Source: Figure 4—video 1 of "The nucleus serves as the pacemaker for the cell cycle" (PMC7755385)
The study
The authors film cycling Xenopus laevis egg extracts, cell-free cytoplasm that alternates between interphase and mitosis, and ask where in the extract mitosis begins. They add different components (sperm, centrosomes, phage DNA) to compare their effects.

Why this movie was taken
It tests one added component, purified HeLa cell centrosomes (up to 8 per mm2), with no sperm or other DNA added. About 3 µl of extract forms a layer about 200 µm thick in one well of a 96-well plate, under mineral oil, imaged by epifluorescence with a 5x objective; images are stitched. Single panel. Red: SiR-tubulin, brighter when bound to microtubules (high in interphase, low in mitosis). Green: NLS-mCherry, which accumulates in nuclei if any are present and disperses when the nuclear envelope breaks down. In another movie of the study a greenish circle is identified as a bubble. The printed clock runs from 2.1 to 721.2 min, about 2.1 min per distinct frame. No scale bar seen.

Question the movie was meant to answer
How do added centrosomes affect the organisation of the extract, and where and when does the microtubule signal change?

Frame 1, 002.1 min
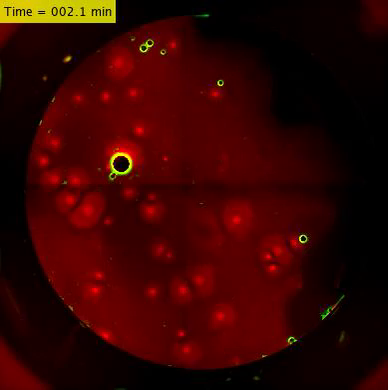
The extract is undiluted frog egg cytoplasm without cell borders, yet it keeps the cell-cycle oscillator: cyclin B builds up, Cdk1 switches on, and APC/C then destroys cyclin. In interphase, microtubules are long and stable; mitotic Cdk1 activity makes them short-lived, so SiR-tubulin should dim. Active Cdk1 promotes its own activation, so in other extract work mitosis spreads as a wave from whichever region fires first. The experiment asks whether centrosomes, which nucleate microtubules and carry cell-cycle regulators, can set that place without nuclei.

Now the added centrosomes are organising asters: several dozen foci of dense microtubules, many ringed by a dimmer halo of outgrowing microtubules. Halo size varies widely, so the centrosomes probably differ in nucleating strength or in when they began. Where neighbours meet, dark seams separate them; in other frog extracts, antiparallel overlaps are pruned at such boundaries, which may apply here. NLS-mCherry marks no nuclei, as expected without DNA; the sharp rings are most likely bubbles. The extract does not reach one side of the well.

Large asters suggest an interphase-like state, but the extract may still be warming and assembling its first microtubules, so one frame cannot establish its cycle phase.

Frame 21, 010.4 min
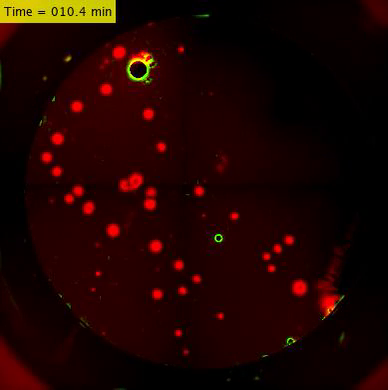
The extract has passed through what looks like mitosis and is re-entering interphase, so the first asters were probably late-interphase structures, which weakens the warming explanation. By 4.2 min most asters had faded, although some haloes persisted along the lower left, near the bottom and toward the upper right. By 6.3 min only faint foci remained. This loss fits Cdk1 making microtubules short-lived, and its uneven timing means mitosis did not start everywhere at once.

Small foci were brightening by 8.3 min, and by 10.4 min they are compact, dense asters, some near their former sites. Cyclin destruction by APC/C has probably let microtubules lengthen again. The cytoplasm between asters stays dim, so assembly now centres on the surviving centrosomes. Several lower-left, bottom and upper-right asters, which kept microtubules longest, are now among the smallest, as expected if regions entering mitosis late also exit late. The large bubble's displacement shows flow, so some foci may have drifted.

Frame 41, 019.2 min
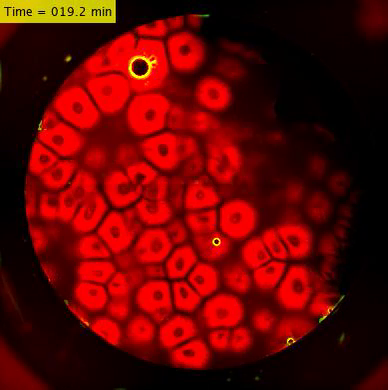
The extract is now firmly in interphase, and its asters are expanding until they tile much of the cytoplasm. With Cdk1 activity presumably low, microtubules live long enough to keep extending outward. An isolated aster right of centre grows about fivefold in radius; if the visible circle is about 4.5 mm across, as 3 µl in a 200 µm layer implies, its edge advances near 28 µm/min, a little above the 20–22 µm/min measured in other frog extracts (PMC5207775).

Free asters stay round, while crowded ones flatten against neighbours and become polygons. The dark seams persist, so the microtubules do not simply interpenetrate, which fits pruning of antiparallel overlaps. Many asters develop dim centres, perhaps because organelles gathered by dynein displace microtubules.

The late upper-right and lower-left foci remain small at first, then expand into large asters, supporting delayed mitotic exit there. Fainter asters also arise in the gaps, so assembly is no longer confined to the earliest foci; these may be weak or deeper centrosomes, or self-organised centres. NLS-mCherry still reveals no nuclei.

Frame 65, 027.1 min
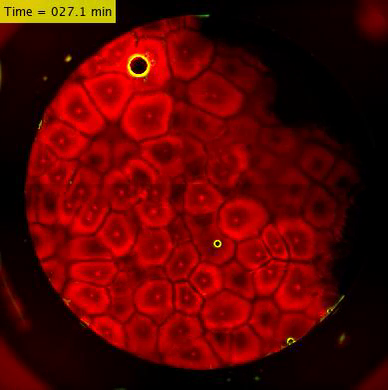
The asters have nearly run out of free cytoplasm, and the extract has become a sheet of cell-like compartments without membranes. By about 23 min, asters that had been round met neighbours and became polygons; the weak ones on the right also spread, leaving narrow seams. Growth stops at these contacts and the seams persist, again fitting pruning at antiparallel overlaps.

From about 23 min microtubule signal falls inside the asters, more in the interior than at the rim. Probably a limited tubulin or SiR-tubulin pool is being shared over a larger volume, while polymer is moved or assembled outward. Rising Cdk1 could contribute, but the intact compartments argue against mitosis yet.

With the interiors dimmer, many compartments reveal a bright central dot, probably the centrosome with its densest microtubules; one on the left holds two. Several fainter, late compartments show only a dark centre, which modestly favours self-organised origins, though their centrosomes may lie out of focus.

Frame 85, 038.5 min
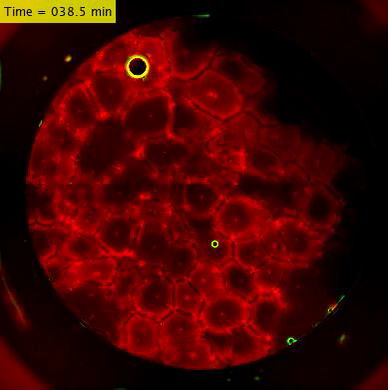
The extract is probably entering its second mitosis of the movie, dismantling the interphase compartments as rising Cdk1 makes microtubules short-lived. The layout changed little until about 33 min, apart from some seams blurring on the left. By 35.4 min, microtubules were being lost in patches: below the large upper-left compartments and along the lower-left and lower-right edges. By 38.5 min most interiors have emptied, so the loss is abrupt.

Microtubules go from compartment interiors first and survive at the rims as a network of bright borders. Cdk1 may rise earlier near aster centres, or the denser rims may simply take longer to disassemble. Many central dots remain, faintly, so centrosomes probably outlast their asters.

The left-hand patch began in a dim, dark-centred area without an obvious centrosome, which gives no support to bright centrosomes triggering mitosis, though low starting signal could exaggerate its lead. An upper-right compartment remains late, as before, but part of the lower left is now early, so timing is only partly inherited.

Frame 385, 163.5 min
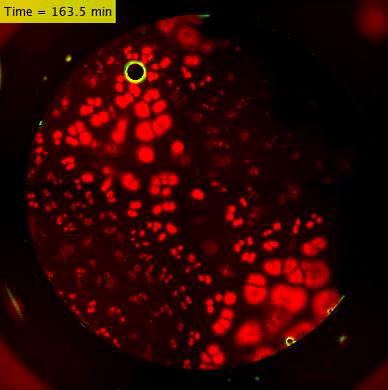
The extract has kept cycling and its microtubule centres have multiplied, most likely because centrosomes duplicate each cycle, as they do in other frog extracts. About 60 early compartments have given way to nearly 200 by 144 min, and the asters now regrowing come in twos and fours. In interphase, seams cross some compartments between neighbouring bright dots, a cleavage-like partition without membranes. Four cycles of about 30 min have passed; a three- to fourfold rise is well below sixteenfold, so duplication or separation probably often fails. In this study's movie without centrosomes, compartments stay coarse, near 130, so self-organised centres alone hardly explain the rise.

Mitotic timing now follows a repeatable map, which strengthens the earlier hint of inheritance. The dim upper-left area that led at 33 min is again among the first to lose microtubules near 67, 96 and 125 min. The lower-right edge, early too, leads at 152 min and regrows first by 158 min; the upper left follows and the upper right lags. The early regions have no obvious excess of centrosomes, so an edge effect is possible at the lower right.

One NLS-mCherry dot appears at the lower left from about 94 min. It brightens through each interphase and vanishes at mitosis, so it is probably a small nucleus on contaminating DNA, although it does not lead mitosis.

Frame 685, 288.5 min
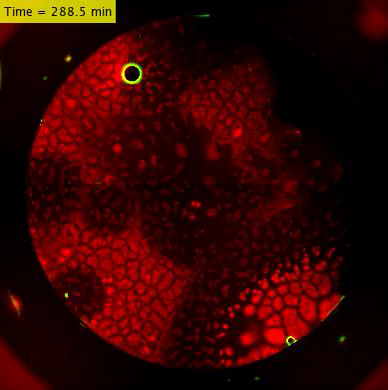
The extract is now coordinated over millimetres: mitosis starts at a few sites and spreads, as expected if Cdk1 activates itself and couples neighbouring cytoplasm. Microtubules are lost first at the lower-right edge (277.1 min); by 283.3 min asters are regrowing there behind the advancing front, while separate foci fire near the centre, at the left edge and left of centre. By 288.5 min another has opened at the lower left, the first fronts have merged, and remaining interphase islands end sharply.

Small NLS-mCherry dots, probably nuclei on contaminating DNA, mark these new foci; a central one is visible by about 210 min and recurs each interphase. Only the lower-right source shows no dot. Nuclei may therefore now be setting timing locally, as they do in other frog extracts (PMC7314552).

If the circle is about 4.5 mm wide, fronts cover roughly 95–115 µm/min, too fast for aster growth to carry them and above the 60 µm/min of mitotic trigger waves elsewhere (PMC11237086), so pre-existing timing gradients probably help.

The map nearly matches the previous cycle's, with a period near 35 min, up from about 30. The centre has overtaken the upper left. The lower-right edge holds some of the coarsest compartments, giving no support to centrosome abundance setting timing. Compartments now number about 500, consistent with continued centrosome duplication.

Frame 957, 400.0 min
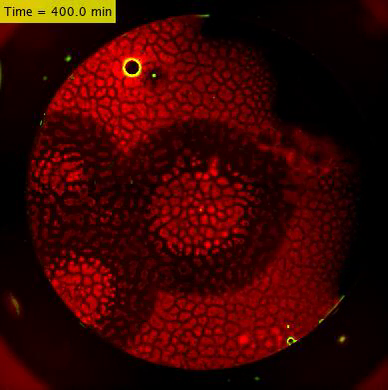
Mitosis now starts almost only at points that hold NLS-mCherry, and these dots have multiplied. They accumulate signal during interphase. Microtubules first vanish around the central cluster (383.3 min), then at the lower left, at the left edge and just left of centre, all at dots. Those dots mostly disappear by 396.2 min, as expected for nuclear envelope breakdown. They are probably small nuclei around trace contaminating DNA, perhaps from the HeLa centrosome preparation; cycling dots argue against inert debris. Nuclei could concentrate cyclin B–Cdk1 regulators and so fire early, as proposed from other extracts (PMC7314552). Asters are everywhere, but few sites lead, further evidence against centrosomes alone setting timing.

Asters regrow behind the central front, forming a ring of mitosis between two interphase zones. The front has slowed from about 80 µm/min near 317 min to about 60 µm/min, if the circle is 4.5 mm wide. This matches mitotic trigger waves in other extracts (60 µm/min, PMC11237086), so relayed Cdk1 activation now probably carries it. The period remains about 35 min. The lower-right edge has lost its lead since about 350 min, and its coarse compartments have subdivided. A dot there has not fired, so presence alone does not fix timing.

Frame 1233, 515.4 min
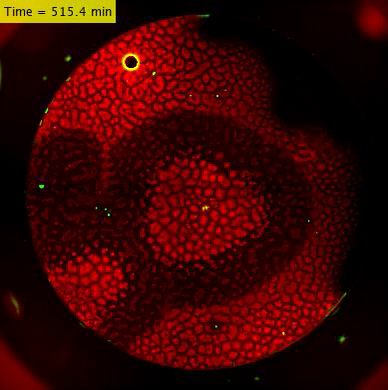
The extract is still oscillating, and the central nuclear cluster now paces most of it. The centre fires again at 498.1 min, just as the previous front finishes near the bubble at the upper left. The front therefore takes almost a whole cycle to cross the extract, probably through relayed Cdk1 activation. It still spreads at just under 60 µm/min, taking the circle as 4.5 mm wide. Firing at 383.3 and 498.1 min, three cycles apart, gives a period near 38 min, so the cycle has slowed slightly.

NLS-mCherry dots brighten and multiply at the centre through interphase. Two remain bright as microtubules vanish around them, then disperse by 502.1 min, so here microtubule loss slightly precedes nuclear envelope breakdown. The lower-left front begins at a lone dot beside a cluster of roughly twenty, so nuclear number alone does not set timing; nuclear size or maturity might.

Left-edge dots fire later, and another has just opened a small microtubule-poor patch at the bottom. Hundreds of asters again wait for these few sites.

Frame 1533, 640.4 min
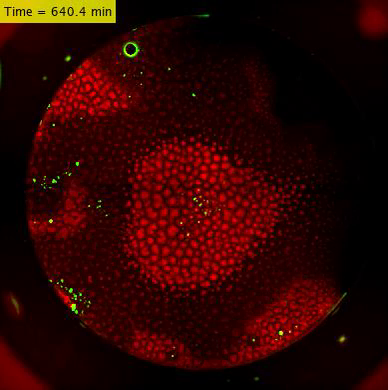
The central nuclear cluster has become the dominant pacemaker, while the lower left has lost its early lead. The centre starts losing microtubules around 615–619 min and is the only new site until about 627 min. Three cycles have passed since 498.1 min, so the period is near 40 min. The front spreads at roughly 57 µm/min if the circle is 4.5 mm wide, as expected for self-amplifying Cdk1 relayed through cytoplasm, and asters regrow behind it from about 627 min.

Nuclei have multiplied, probably as contaminating DNA replicates and segregates. The central NLS-mCherry dots outlast the surrounding microtubules by several minutes, mostly disperse by 627.1 min, then re-form within the new asters. This supports envelope breakdown following microtubule loss here.

The large lower-left cluster keeps its microtubules until about 635 min and its nuclei are still intact, so nuclear abundance alone does not set timing; that region may cycle more slowly. Secondary mitotic patches still open beside dots at the right, bottom, upper and left regions, while asters everywhere await a front.

At the upper edge by the bubble, the extract is failing to leave mitosis normally: microtubules lost there by about 618 min have not returned by 640.4 min, although earlier cycles rebuilt them within about 10 min, and the dark zone is widening.

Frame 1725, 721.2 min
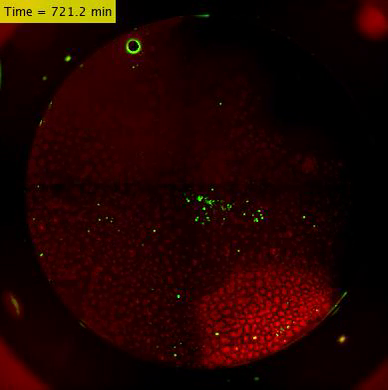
The extract now seems to be failing to cycle, because microtubules vanish and are not rebuilt. The centre launches one more mitotic front from about 658 min, but asters regrow behind it only in the lower half; the upper half stays dim with weak aster remnants. A front of loss then descends at roughly 35–40 µm/min if the circle is 4.5 mm wide, about two-thirds of the earlier mitotic speed.

It crosses the central cluster by about 702 min. That is when the centre's next mitosis was due, yet many nuclei still retain NLS-mCherry at 721.2 min. Ordinary mitosis dispersed them within about 10 min, so this loss probably occurs without full Cdk1-driven envelope breakdown. Left-edge asters that regrow by about 698 min are gone by 706.3 min, far too soon for a 40-min cycle. Apoptosis is one candidate, because caspase activation crosses other frog extracts as a slower wave than mitosis (27.5 against 60 µm/min, PMC11237086). Energy depletion or prolonged partial Cdk1 activity remain possible.

The lower-left cluster does complete a late mitosis: its nuclei disperse by 698.1 min, but robust asters do not return, and loss spreads rightward from there too. The lower right regrows asters and small nuclei after its last mitosis and remains the only strong interphase island, shrinking from above and the left. The centre no longer paces the extract.

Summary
Frog egg cytoplasm carries a Cdk1–APC/C oscillator that repeatedly dismantles and rebuilds microtubule asters. The first mitosis removed most asters by 6.3 min. Asters then expanded from dense, centrosome-like foci and tiled the extract by 27.1 min, with dark seams between neighbours. From about 33 min, microtubules were lost in patches, and the cycle repeated.

The kymograph shows more than fifteen losses near the bubble, with the period lengthening from roughly 30 to 40 min. Compartments rose from about 60 to more than 500 by 270 min, probably as centrosomes duplicated. Mitosis became coordinated over millimetres by 250–288 min.

Unexpected NLS-mCherry dots, probably nuclei around contaminating DNA, appeared at the lower left from about 94 min and at the centre from about 210 min. By 250–288 min most fronts began at such dots. The central cluster then paced much of the extract. Its fronts slowed from about 105 to just under 60 µm/min by 350 min (if the circle is 4.5 mm wide), the speed of mitotic trigger waves elsewhere (60 µm/min, PMC11237086). From about 615 min, microtubules near the upper well edge failed to recover. This loss spread inward, and by 721.2 min only the lower right kept strong asters.

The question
The movie answers this partly. Added centrosomes probably organise the cytoplasm into aster-centred compartments (2.1–27.1 min). In this study's movie without centrosomes, the extract starts uniform, without foci. Compartments still form there by about 63 min, but stay near 130 rather than multiplying. Centrosomes thus seem to supply early foci and multiplication, not compartments as such.

Centrosomes did not visibly set mitotic timing. Microtubules were lost first in a patch without an obvious centrosome (33–38.5 min, and again near 67, 96 and 125 min), then repeatedly at the lower-right edge, which had some of the coarsest compartments (152–288.5 min). Hundreds of asters later waited for fronts from a few sites (383–640 min; clear at 515.4 min).

Those late sites held NLS-mCherry dots, suggesting nuclei act as pacemakers, as in other frog extracts (PMC7314552), but some dot-rich regions fired late. These nuclei also mean that the movie no longer tests centrosomes alone after about 210 min.

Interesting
1. Small NLS-mCherry bodies appeared without added DNA, multiplied and cycled. They are probably nuclei built on contaminating DNA, perhaps from the centrosome preparation (fairly confident; the source is a guess). In this study's movie with centrosomes plus the replication inhibitor aphidicolin, no growing clusters are evident and fronts come mainly from the well edge, which fits DNA replication driving the clusters. DNA staining and DNase-treated centrosomes would test the source.

2. The final microtubule loss differs from mitosis. It spread inward from the upper edge at roughly two-thirds of the earlier front speed, and central nuclei still held NLS-mCherry at 721.2 min. Apoptosis is one candidate, since caspase waves cross frog extracts at 27.5 µm/min (PMC11237086); energy depletion or ageing are others (confident that it is distinct, unsure of the cause). The no-centrosome movie also goes dark, near 490 min, so centrosomes are not required. A caspase sensor, a Cdk1 activity sensor and late energy-mix addition would separate these.

3. The large bubble shifts in small steps, and these are largest while microtubules are scarce or regrowing after mitosis, not during the loss itself. Growing asters may push or reorganise softened cytoplasm, mechanically coupling distant regions (moderate confidence in the timing, low in the mechanism). Tracer beads, with nocodazole or actin inhibitors, would show what drives the movement.

